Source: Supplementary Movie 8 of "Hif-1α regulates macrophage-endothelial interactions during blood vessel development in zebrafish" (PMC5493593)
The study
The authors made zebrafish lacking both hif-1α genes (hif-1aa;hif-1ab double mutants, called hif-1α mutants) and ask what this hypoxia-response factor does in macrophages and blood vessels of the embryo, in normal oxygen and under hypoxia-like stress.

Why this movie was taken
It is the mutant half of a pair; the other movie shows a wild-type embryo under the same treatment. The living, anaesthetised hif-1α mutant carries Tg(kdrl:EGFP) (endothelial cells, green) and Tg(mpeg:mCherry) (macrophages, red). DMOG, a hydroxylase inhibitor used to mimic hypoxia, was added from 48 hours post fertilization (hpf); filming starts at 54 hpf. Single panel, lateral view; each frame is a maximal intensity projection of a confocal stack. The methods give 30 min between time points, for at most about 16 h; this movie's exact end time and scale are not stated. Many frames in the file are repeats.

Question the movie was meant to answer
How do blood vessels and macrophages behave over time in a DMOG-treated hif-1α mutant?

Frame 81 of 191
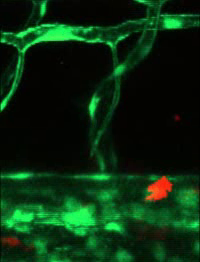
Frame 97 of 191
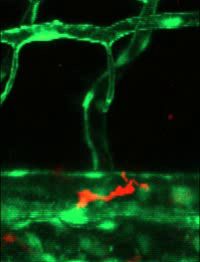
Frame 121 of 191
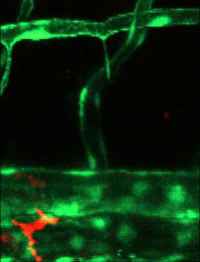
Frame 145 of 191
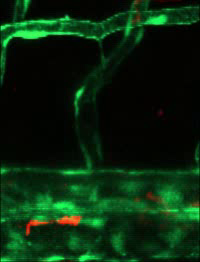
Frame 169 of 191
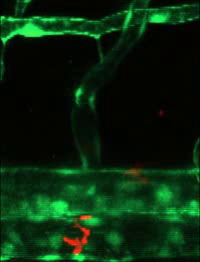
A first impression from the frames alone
Staged loss of one intersegmental vessel: detachment, one-step loss of half its length, a closed hollow stump, collapse, then slow stalled withdrawal. Frames: the tapered base ends short of the aorta by 81. The lower half is gone between 91 and 97. A blunt stump with paired walls and a rounded closed end persists and shortens at 107. It becomes a solid strand by 113, and the strand is still attached but not rebuilt at 188. The order is unusual in mixing an abrupt step, which suggests rupture or recoil, with slow regression, which suggests pruning. An end that seals while the lumen is still open implies the tip closed quickly and was perhaps still pressurised from the dorsal vessel. Rupture without repair, flow-driven pruning, or normal loss of an aortic link can't be told apart in one embryo.

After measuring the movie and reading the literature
An embryo's trunk vessel snaps back and withers
In one mutant zebrafish embryo given a hypoxia-mimicking drug, one small trunk vessel thins, lets go of the aorta, loses nearly half its length between two successive images, briefly remains as a closed-ended tube and then shrinks to a thread; the source paper already shows this same vessel as an unrepaired rupture followed by regression.

Cause is untested here: the movie has no marker for flow, leakage, junctions or cell death, and this is one vessel in one mutant embryo. What is seen is clear, and most of it is already in the paper.

Intersegmental vessels link the aorta below to a dorsal vessel above. One such link is lost, while a deeper one crossing behind it survives; a third leaves the field. The file holds about 24 real time points, half an hour apart by the Methods. The vessel starts 141 px long, touching the aorta. Its base is tapered by frame 17 and clearly short of the aorta from 73. It dims and thins modestly, from mostly 8-10 to about 5-9 px. Length then falls from 124 px at frame 89 to 69 at 97, about 40 um in one interval, and to 45 at 105. There the remnant has two walls meeting in a rounded end. By 113 it is a thin-necked strand, and it halves again to 21 px by 185, so withdrawal does not stall. Drift is too small to explain this.

The first reader's pressurised rupture is not required. Published regression runs through stenosis, retraction and resolution, and a lumen can divide into closed compartments before cells part. Against a purely gradual account, 40 um in one step suggests recoil or loss of a distal cell. Against a flow shift, the deeper vessel does not clearly widen beforehand: its mid-height wall spacing is about 8-12 px up to frame 81, 16-18 at 105-113 and 20-23 late, and early values are confounded by overlap. I favour disconnection of a thinning vessel followed by regression, at about 60%, with primary rupture the main rival.

Across movies, an intersegmental vessel shortens from the aortic side in 2 of 2 DMOG movies showing the aortic link, and in 0 of 2 without DMOG. In the wild-type event it regrew most of the way; its time gap is uncertain because figure labels and movie spacing disagree. Only the mutant vessel showed a closed, open-lumened stump.

Fig 7c marks this very vessel: 'rupture and subsequent regression'. The text mentions collapsed ends and disconnection from the aorta; Supp. Fig. 11 shows a slower morphant case, and Supp. Fig. 4 a dorsal-vessel rupture. The figure skips the two key time points between 5 and 7.5 h. That staging, from one vessel, is all that is left as new.

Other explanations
Hypoxia-stress rupture left unrepaired because macrophages do not assist (authors' reading; about 30% as the primary cause of this event). FOR: more disconnections in DMOG mutants (Fig 2p) and in macrophage-ablated embryos (Fig 4l); erythrocyte leakage at another rupture (Supp. Fig. 10); the abrupt step. AGAINST: dimming and thinning before the break; no leak or flow marker here. It overlaps with the leading reading, because regression follows either way.
Normal loss of the aortic link during vein formation (about 7%). FOR: right stage, and that link narrows and detaches. AGAINST: no venous connection is visible and nearly the whole vessel is lost.
Projection, focus or bleaching artefact (about 3%). AGAINST: small drift, the vessel behind stays visible on the same rows, the tip keeps moving dorsally. The dimming at f73 could be partly focal.
Still-pressurised stump: untested; the neck narrows from about 6 px (f97) to 4 px (f113). Tricaine and mounting may contribute; tricaine-dependent vessel defects are reported in svep1-deficient embryos.

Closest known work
PMC5493593 (source, opened): same vessel, same disconnection and regression; only the fine staging is left as new.
PMC4401640 (opened, passages; nearest outside paper): selection, stenosis, retraction, resolution, shown for zebrafish intersegmental vessels leaving the aorta; differs in being normal remodelling triggered by a venous connection.
PMC4401649 (opened, passages): pruning with early (type I) or late (type II) lumen collapse, lumen split into compartments, including intersegmental links to the aorta; differs in no mutant or DMOG and in cell-level resolution.
PMC3795766 (opened, passages): eye vessel becomes partly unicellular, detaches and regresses, aided by flow differences; different vessel.
PMC8977097 (opened, passages): dorsal connections regress in svep1-deficient embryos under tricaine or reduced flow; different segment.
PMC6028026 (abstract opening only): macrophages in wound vessel sprouting and regression.

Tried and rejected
Drift or focus as cause of the abrupt loss: rejected. First detachment at 81: rejected; a clear gap is there at f73, taper earlier. Stalled withdrawal: rejected. Bulbous tip at f97: not accepted. Neighbour widening before the loss as evidence of flow-driven pruning: tested and not supported; widening is seen with or after it. Abruptness as mutant-only: not accepted, as the wild-type DMOG movie has a between-image loss too, with doubtful time gap; phase correlation did not settle it. Three searches for a sealed blind stump after zebrafish vessel rupture found no report; title and abstract search only, so weak evidence. Cannot be run: leak, flow, junction, cell-death and pressure tests, and a matched untreated mutant.

